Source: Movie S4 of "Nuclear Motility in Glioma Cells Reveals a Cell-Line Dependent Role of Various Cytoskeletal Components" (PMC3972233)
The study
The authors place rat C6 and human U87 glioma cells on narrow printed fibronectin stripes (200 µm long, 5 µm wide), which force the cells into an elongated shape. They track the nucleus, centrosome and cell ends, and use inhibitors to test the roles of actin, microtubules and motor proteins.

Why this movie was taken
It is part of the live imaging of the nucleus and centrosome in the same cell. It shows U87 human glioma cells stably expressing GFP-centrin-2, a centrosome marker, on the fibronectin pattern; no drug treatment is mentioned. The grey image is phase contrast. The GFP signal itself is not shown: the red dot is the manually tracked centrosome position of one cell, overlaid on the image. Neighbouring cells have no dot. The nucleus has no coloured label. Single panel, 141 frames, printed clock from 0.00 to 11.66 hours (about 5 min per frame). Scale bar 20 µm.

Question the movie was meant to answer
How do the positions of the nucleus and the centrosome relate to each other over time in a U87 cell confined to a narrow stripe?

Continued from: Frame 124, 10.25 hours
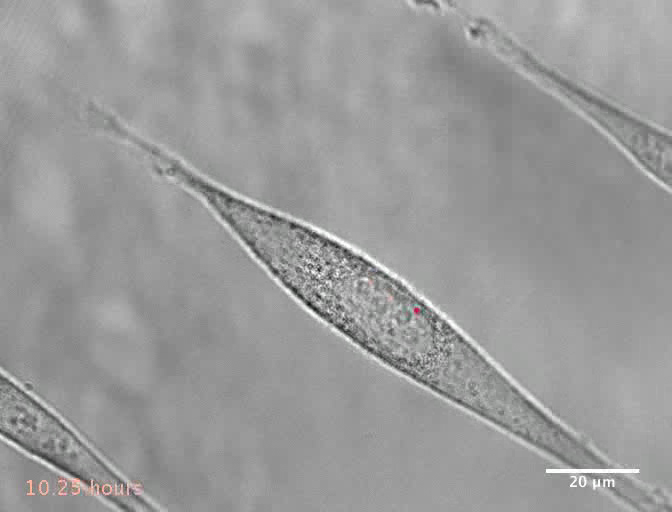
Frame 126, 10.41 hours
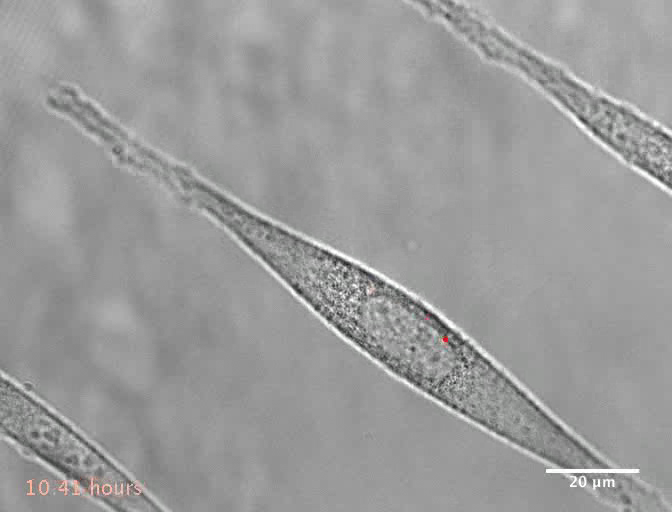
The nucleus and centrosome keep moving toward the old front, but in alternating steps, so their link still looks loose. Over the first five minutes the nucleus creeps forward roughly 4 µm while the centrosome advances only about 1 µm. The centrosome then moves about 7-8 µm along one side of the nucleus as the nuclear front rim barely shifts. It still lies several µm short of that rim, so it has not yet overtaken the whole nucleus. The granules on both sides of the nucleus also move forward, so cytoplasmic flow may contribute here along with dynein-driven pulling on microtubules.

The faint tail process re-extends about 8 µm and broadens, its tip briefly forming a rounded loop. This suggests renewed actin protrusion and adhesion opposite a front that still holds. Reversal becomes more likely, but neither organelle has turned.

Above, the neighbour's granular body advances behind a thickening process, whose tip leaves view toward the other cell.

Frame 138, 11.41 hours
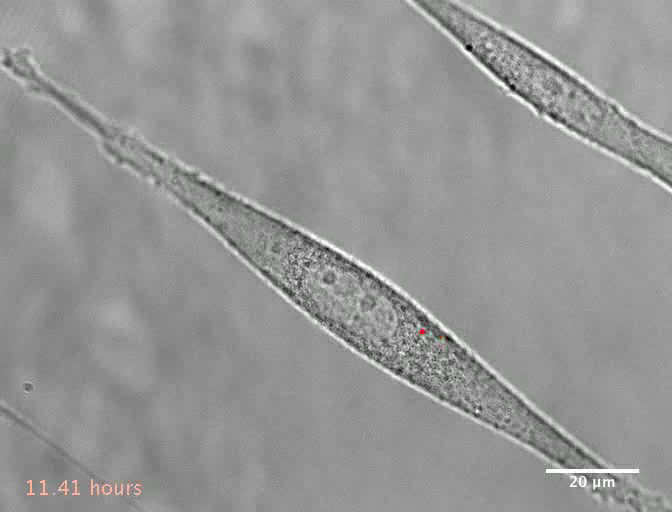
The cell reverses a tenth time, with the swap finished before either organelle turns. By 10.58 hours the centrosome has moved about 12 µm, past the nuclear rim facing the old front. It then slows as the nucleus creeps up and stalls. Granules that lay mostly behind the nucleus now gather around the centrosome; this later shift suggests dynein carrying them along microtubules, though flow could help.

The tail first recoils about 17 µm, then regrows roughly 30 µm by 11.25 hours. After 10.91 hours the nucleoli move back about 18 µm and the centrosome about 20 µm, nucleus leading, over several frames. Their gap widens slightly, then narrows to about 13 µm. The old front still extends out of view with no visible recoil, so sudden release is not needed to start this body reversal; traction from the new process probably suffices.

The lower neighbour leaves a thin strand. Above, a granular body enters behind a departing one, supporting two cells.

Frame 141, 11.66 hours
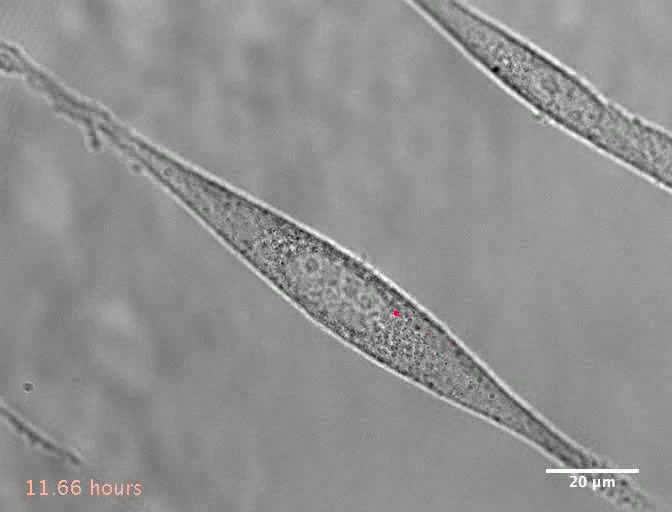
The cell keeps moving slowly in its new direction as the movie ends, with the nucleus leading and the centrosome following. Over 15 minutes a leading nucleolus advances about 4-5 µm and the centrosome about 7 µm, at roughly 2-3 µm per frame, so their gap shrinks by only about 2 µm. Most granules stay with the centrosome behind the nucleus, with a smaller group ahead.

The new process extends out of view, leaving short side strands near its base, while the opposite process thins and frays without an abrupt recoil. This supports my reading that traction from the new front, rather than sudden release, moves the body in this tenth reversal.

Across the movie the nucleus repeatedly ends up leading after reversals, while the centrosome changes sides, so their coupling is loose. Force on the nucleus probably comes from actomyosin or dynein, but untreated cells cannot separate these.

The lower neighbour's thin strand gives way to a thicker, knobbly-ended process, probably renewed protrusion along its track.

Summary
Confined to a narrow fibronectin stripe, this U87 cell shuttled back and forth, its centrosome turning ten times: near 0.6, 1.7, 2.8, 4.0, 5.0, 6.0, 7.1, 8.2, 9.5 and 10.8 hours. In a typical cycle the tail re-extended while the body still moved slowly toward the old front. The nucleus stalled or crept back as the centrosome drew level or passed it. The old front then usually lost adhesion and recoiled, leaving retraction fibres and sometimes a blebbing rear (4.16 hours), and the body moved off with the nucleus leading. Released actomyosin tension probably added to traction from the new front. The tenth reversal was gradual, with no visible recoil, so sudden release is not essential. Tail regrowth alone did not predict reversal, since some tails regrew and withdrew without turning the body (4.33 hours). Actomyosin and dynein probably move the organelles, but this untreated cell cannot show their shares.

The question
The nucleus and centrosome have no fixed order or spacing; their link is loose. After each reversal the nucleus leads and the centrosome trails, then the gap usually changes and the centrosome often catches up. In several cycles it passes the nucleus toward the old front before the body turns, clearly by 1.58, 3.75, 5.00, 8.16 and 10.58 hours. In others it reaches only the middle of the nucleus before the recoil completes the swap (7.08 and 9.50 hours). The frames at 4.16, 6.33, 9.08 and 11.66 hours share one travel direction and show the nucleus ahead; 1.08, 3.50 and 5.16 hours show the opposite order along the stripe. A C6 cell in a companion movie, with a labelled nucleus, behaves alike: its centrosome trails in about four-fifths of clearly moving frames and changes sides around reversals. The positional answer is clear for this cell, but partial overall: one tracked U87 cell, an unlabelled nucleus, manual tracking and cell ends often out of view. Causes remain untested.

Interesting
1. Reversals came at regular intervals, 1.0-1.3 hours, and the centrosome turned in two limited zones roughly 75-110 µm apart. Fixed turning zones favour the front meeting the ends of the 200 µm stripe, but those ends are not visible and an internal polarity oscillator remains possible. I am confident of the repetition, not the cause. Imaging whole stripes of different lengths, or closed rings, with a Rac or RhoA activity sensor would separate these.

2. Granules and centrosome usually moved together but sometimes separated: the centrosome moved along the nucleus ahead of most granules near 7.75 hours, while some granules led it by 9.50. This suggests separate forces on each, rather than bulk flow alone. My confidence is moderate, because the centrosome was tracked by hand and sometimes jumped about 20 µm in one frame. Labelled lysosomes, GFP-centrin and EB3 imaged together, with acute dynein inhibition, would test it.

3. Both neighbours rounded up near 3.6 hours and then divided: the lower split into two bodies by 4.16 hours and re-spread within minutes, and the upper became two overlapping bodies at 4.50 hours, with two cells later sharing its stripe. I am confident for the lower cell and fairly confident for the upper, although chromosomes are unlabelled and the cells overlap. The near-simultaneous timing may be chance. It would be worth asking whether daughters inherit the mother's direction of travel; a histone marker with GFP-centrin, imaged over the whole stripe, would test this.

